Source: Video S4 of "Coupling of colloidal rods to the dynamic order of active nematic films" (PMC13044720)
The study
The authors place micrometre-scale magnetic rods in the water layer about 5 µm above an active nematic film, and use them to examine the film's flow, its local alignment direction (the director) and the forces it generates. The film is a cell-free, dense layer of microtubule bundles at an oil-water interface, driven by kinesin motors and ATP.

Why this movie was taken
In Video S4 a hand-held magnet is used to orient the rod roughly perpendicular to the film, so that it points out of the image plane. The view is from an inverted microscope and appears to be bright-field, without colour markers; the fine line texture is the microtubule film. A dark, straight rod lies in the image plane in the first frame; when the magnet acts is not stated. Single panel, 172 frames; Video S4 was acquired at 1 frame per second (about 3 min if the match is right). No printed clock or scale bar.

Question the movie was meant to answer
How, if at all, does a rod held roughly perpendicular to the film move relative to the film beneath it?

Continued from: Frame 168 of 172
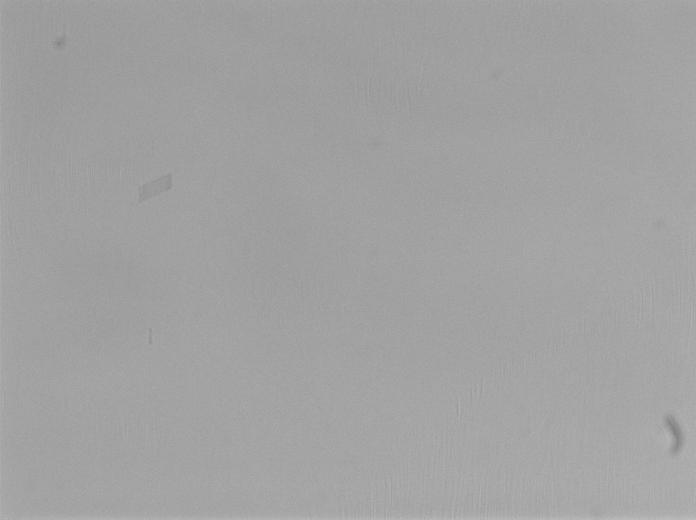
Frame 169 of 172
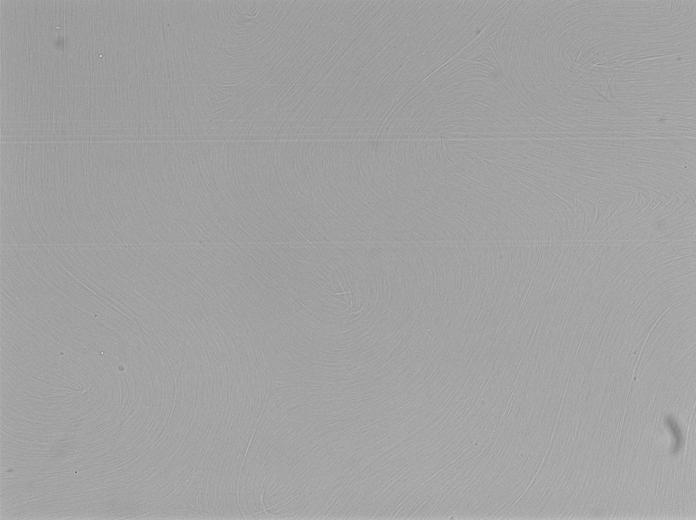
The film is still active and strongly bent, but this frame almost certainly shows a different patch of it. Only the blurred marks on the optics keep their places, and the film-driven flow could not have carried the rod out of view in one frame, since at its recent pace it needed several. The rod's absence therefore says nothing about its being stood up. Several small dark specks lie in the new area, and any might be debris or a rod seen end-on; none can be matched to the earlier rod or compact object.

With the smear gone, bundles run in many directions, supporting the reading that the previous upright striations were not realignment. Upright bundles bend into diagonals, and nested arches wrap around folds at the centre and lower left, probably +1/2 defects formed where motor-driven extension buckled the film. One still view cannot show their motion. The rod's last turn therefore cannot be followed up, and the perpendicular test remains undemonstrated.

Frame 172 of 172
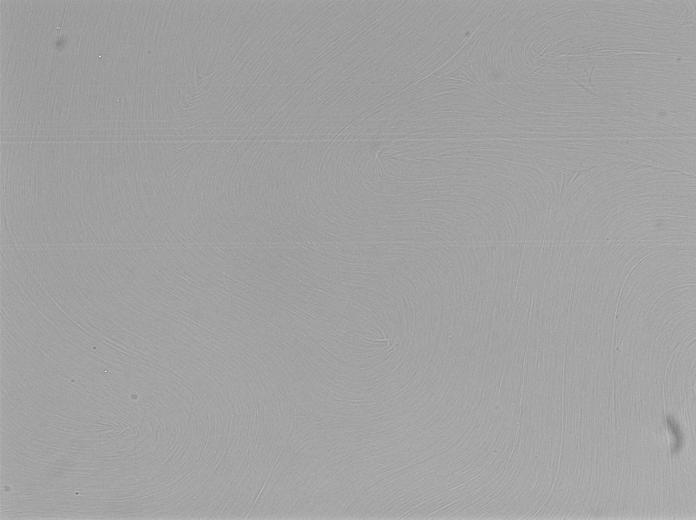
The film's motors drive a counterclockwise circulation here, bounded by folds travelling in opposite directions. Two upper hairpins advance leftward, while the central and lower-left hairpins advance right and down. All move head-first, strengthening their reading as extension-driven +1/2 defects. Specks sink on the left and one climbs leftward on the right, completing the loop; such opposed motions rule out a simple stage shift.

The lower-left defect covers nearly twice the distance of the specks beside it. A defect is a pattern that can advance as bundles reorganise, so it need not move with the nearby fluid. One bright bead also lags its neighbours by about a third, perhaps because it sits at another height.

No in-plane rod appears, and no speck can be identified as an upright one. The movie ends with in-plane rods carried and turned by the film, probably through its flow, but the perpendicular test unanswered, which makes the Video S4 match doubtful.

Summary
Kinesin motors, fuelled by ATP, slide oppositely pointing microtubules apart, so bundles extend. In other extensile nematics this makes aligned film bend and form self-propelled +1/2 defects (PMC6104062), and this film behaves accordingly, though motor activity was not varied here. The film stays dense and locally aligned while folds and hairpins continually reorganise it. Times assume 1 frame/s.

One rod, almost certainly the same throughout, is followed from 0 to about 168 s. It is carried along a winding path, turning clockwise by about 130° in the first 22 s, then reversing several times. It leaves the view briefly around 128-129 s and 134-135 s; marks stuck in the sample and its continuing drift and turn re-identify it after the first gap, and its tilt and a blurred neighbour make it probably the same after the second. It then rides the arches ahead of a probable +1/2 defect, turning counterclockwise, then clockwise from about 165 s. It keeps its full length. At 169-172 s no rod is visible, while hairpins advance head-first around a counterclockwise circulation.

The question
This movie does not answer it. The rod is never seen to stand up: its length is nearly the same in frames 1, 65, 136 and 161, so it lies in plane, and frame 168 only smears it. The compact dark objects (frames 128 and 150-168) could be upright rods, but debris is likelier, and no tilt was seen. The rod's absence in frames 169-172 follows a change of view.

What the movie shows instead is an in-plane rod that follows the film. Its angle differs from the surrounding bundles by a median of 6°, and by less than 15° in nine tenths of the frames where this could be measured; after frame 160 the bundles around it are too strongly curved to say. Pooled over frames 1-121, the bundles beside the rod move in its direction and match its displacement to within about a fifth; this is an average from weakly matching texture, so slip in any single frame is unknown.

The Video S4 match is probably wrong. Another movie of the paper, on a camera view with the same blemishes, shows a rod blurred at one end whose apparent length falls almost to a dot, as a magnet-tipped rod should. The first file shows a misaligned rod turning back toward the bundles, so file order does not follow video number. This recording more likely belongs with the in-plane Videos S1-S3, one of which runs at 2 frames/s.

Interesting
1. A wavy fibre often turns opposite to the rod, yet each follows its own bundles (frames 1-48, about 57-62 and 69-109). If the fibre is non-magnetic, it is a built-in control favouring flow or director over magnetic torque. Fairly sure of the motion, less of the cause. Test: non-magnetic rods of equal size, and ATP depletion.

2. The rod turns against the inferred surrounding rotation (about frames 109-125, 166-167), and sometimes moves almost broadside (161-165). Local stretching, or the director, may outweigh vorticity. Moderately sure; nearby flow was inferred from few specks. Test: track tracers at the rod's height and compare its rotation with that predicted from vorticity and strain, with and without director coupling.

3. The lower-left hairpin travels nearly twice as far as adjacent specks (frames 169-172). The defect may advance through bundles rather than with them, the specks may sit higher in slower water, or they may simply lie off the defect core, since in theory the flow at the core propels the defect (PMC8791053). Low certainty from four frames. Test: sparsely labelled microtubules plus tracers at known heights.

